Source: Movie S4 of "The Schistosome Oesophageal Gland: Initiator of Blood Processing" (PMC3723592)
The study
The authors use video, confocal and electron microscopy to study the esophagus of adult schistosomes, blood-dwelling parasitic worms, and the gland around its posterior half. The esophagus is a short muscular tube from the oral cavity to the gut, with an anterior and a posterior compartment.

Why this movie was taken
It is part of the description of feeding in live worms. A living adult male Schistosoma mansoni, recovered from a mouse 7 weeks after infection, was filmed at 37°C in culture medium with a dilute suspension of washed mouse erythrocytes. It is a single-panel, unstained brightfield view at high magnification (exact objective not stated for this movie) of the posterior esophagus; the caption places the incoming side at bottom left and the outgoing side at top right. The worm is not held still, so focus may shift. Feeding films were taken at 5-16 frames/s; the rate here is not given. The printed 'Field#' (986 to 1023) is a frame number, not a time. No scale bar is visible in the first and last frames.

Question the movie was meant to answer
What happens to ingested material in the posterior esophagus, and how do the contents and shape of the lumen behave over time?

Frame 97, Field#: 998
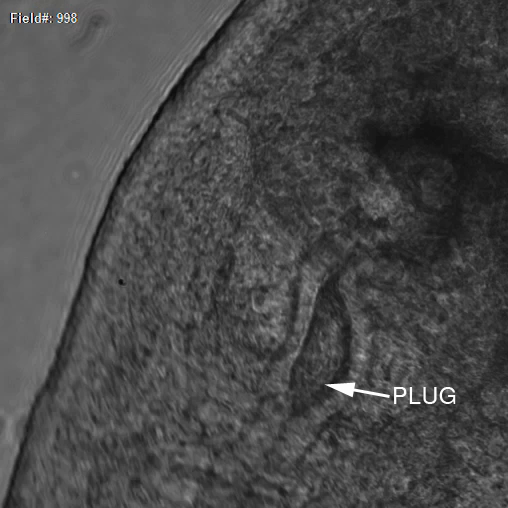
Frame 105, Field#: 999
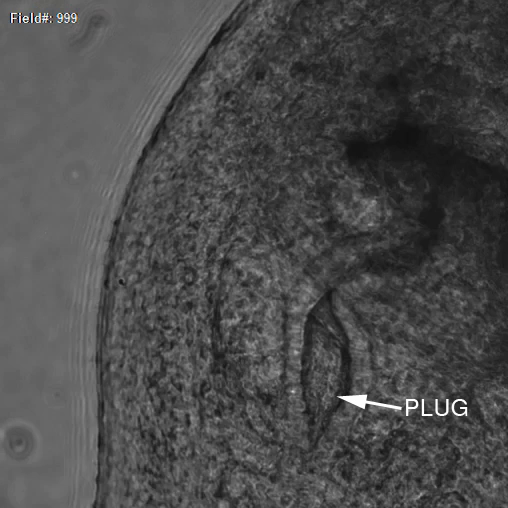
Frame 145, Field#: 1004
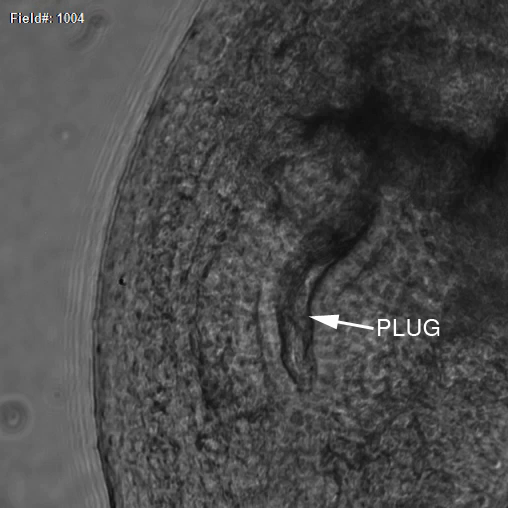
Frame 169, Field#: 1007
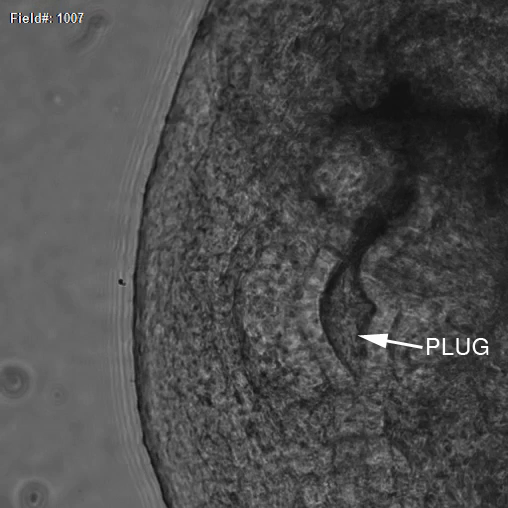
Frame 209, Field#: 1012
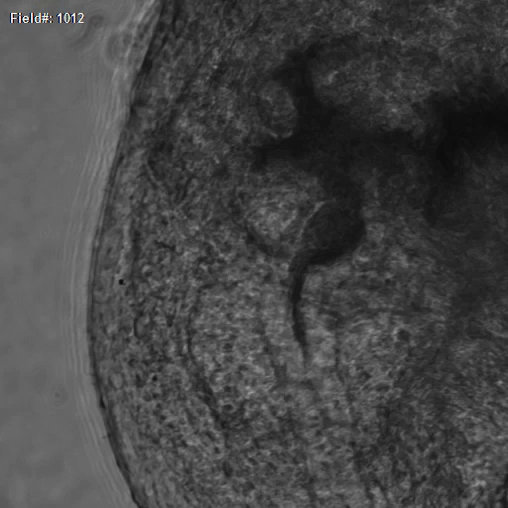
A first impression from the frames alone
The 'stationary' plug is mobile: it enters the neck, draws back, then disappears in a second stroke. The frames show a pale streaked strand drawn into the neck at Field# 1001-1003. It shortens as the chamber broadens at 1004-1007, and the streaked material is then lost from the collapsing chamber at 1008-1011. Earlier work describes the plug as tethered and stationary with blood flowing round it. My inference is that the plug can be released or rotated, perhaps after a first failed or partial stroke. Passage into the gut is not seen, because the gut fluid is opaque.

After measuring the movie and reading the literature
Pale plug fades as the throat chamber closes
In one feeding blood fluke, the pale clump described as fixed in the throat stretches toward the outlet and disappears from view as the chamber squeezes shut, but the film cannot tell whether it was swallowed, flattened or merely hidden.

What cannot be shown comes first: passage of the plug into the gut, backward motion, and repetition. The gut is opaque, texture tracking failed on control tissue as well as the plug, and 0 of 2 other feeding movies could test it. Everything below is one closing event in one worm, in 12 distinct images of 38.

Li and colleagues describe trapped leucocytes forming a stationary plug with blood flowing past. The first reader saw the plug enter the neck, draw back, then disappear.

A pale strand is present in the neck in three consecutive images, Field 1001-1003, peaking at 1.71 times tissue brightness and falling to 0.70 by 1008. The authors label it as plug and Figure 4C appears to show it. It is smoother than the chamber core, so it could be clear fluid.

Drawing back is not established. The lumen shortens almost steadily, 189 to 80 pixels. The chamber does widen after 1003, but dark fluid filling the neck could hide the strand without recoil.

The disappearance is real as loss from view: pale pixels fall 1057, 548, 210, 133, 3 over 1007-1011, while lumen area falls six-fold, robust to threshold and outline. The adjoining pocket darkens over the same images, though by one measure it was darker still at 1002.

Two results speak against reading this as release. No pale plug can be made out before Field 994, when the lumen is thin or solid dark. And tissue sharpness is high in all 17 plug-labelled images, but lower at nearly every other time, dropping at 1011. On the other side, most of the fall happens at 1007-1010, in sharp images, so focus alone does not explain it; squeezing or dark fluid must contribute if the plug stayed.

I favour a single closing stroke that squeezes or hides the core (about 0.55). Substantial downstream loss remains possible (about 0.3); the full two-stroke story is unlikely (about 0.1).

Leucocyte escape is already known: damaged cells lie in the gut in Figure S3, and PMC12998952 found labelled cells in the gut of about 20% of control males. What I did not find in print is the image-by-image stretching and loss from view of the labelled plug. For this one event 'stationary' is an incomplete description, since the visible core changes shape and place within the chamber, but its fate and any release mechanism are untested. Labelled leucocytes filmed at a known rate would settle it.

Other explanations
(a) Part or most expelled into the gut (about 0.3). For: converging streaks, early pale loss in sharp focus, pocket darkening from 1007. Against: nothing pale is seen in the opaque pocket; the pocket was as dark by one measure at 1002; the plug was not visible before 994 either.
(b) Stays, flattened or out of plane (about 0.35). For: elliptical lumen in Figure S3B, turning worm, sharpness drop at 1011. Against: sharp at 1008-1010.
(c) Stays, masked by dark fluid (about 0.2). For: solid dark lumen at 991-992. Against: pale core coexists with dark fluid at 1000-1007.
(d) Moved toward the mouth (about 0.05): no pale mass upstream at 1012-1018, but that end leaves focus.
The remaining 0.1 is undecided. Separately, the neck strand alone is clear fluid or a refractive edge, not plug (about 0.4): smoother and brighter than the core; against, it is continuous with the core and labelled by the authors. Repeated or spliced frames: regular 8-frame holds with a running Field counter, so they do not explain it.

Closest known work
Nearest: PMC12998952 (opened by passages): adults fed GFP leukocytes; about 20% of control males had labelled cells in the gut, about 60% after foxA knockdown. Same: leukocyte material can pass the esophagus. Different: no film of passage in the passages read. PMC3723592 (source, opened): plug, flow round it, damaged leucocytes in gut; calls the plug stationary. PMC4133383 (opened by passages) and PMC4498593 (opened by passages) repeat the stationary plug; the latter finds the lumen occluded by debris in self-curing macaques. PMC4671649 (opened by passages): mucus-like trap, damaged leucocytes in gut. PMC5825161 and PMC4269844, opened by passages: plug repeated, no motion. PMC8673669 (opened by passages): gland needed for dextran uptake. PMC11601278 (preprint of PMC12998952): not opened. Left as new: only the image-by-image stretching and loss from view of the labelled plug during one closing stroke.

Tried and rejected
Texture tracking between consecutive images: plug, tissue and ring controls all scattered; decides nothing. Plug fate in S2 and S3: resolution too low. The first focus measure (fixed box) suggested steady focus to 1010 but 60 at 1011; a measure centred on the lumen confirmed a drop at 1011 and lower sharpness whenever no plug was labelled, so I lowered the release probability. Area balance (lumen loss about 3350 px; pocket gain about 1200 px) rejected as proof: two-dimensional, and the box includes old gut content. Field 990 brightness discarded. Six searches returned no paper on plug release.

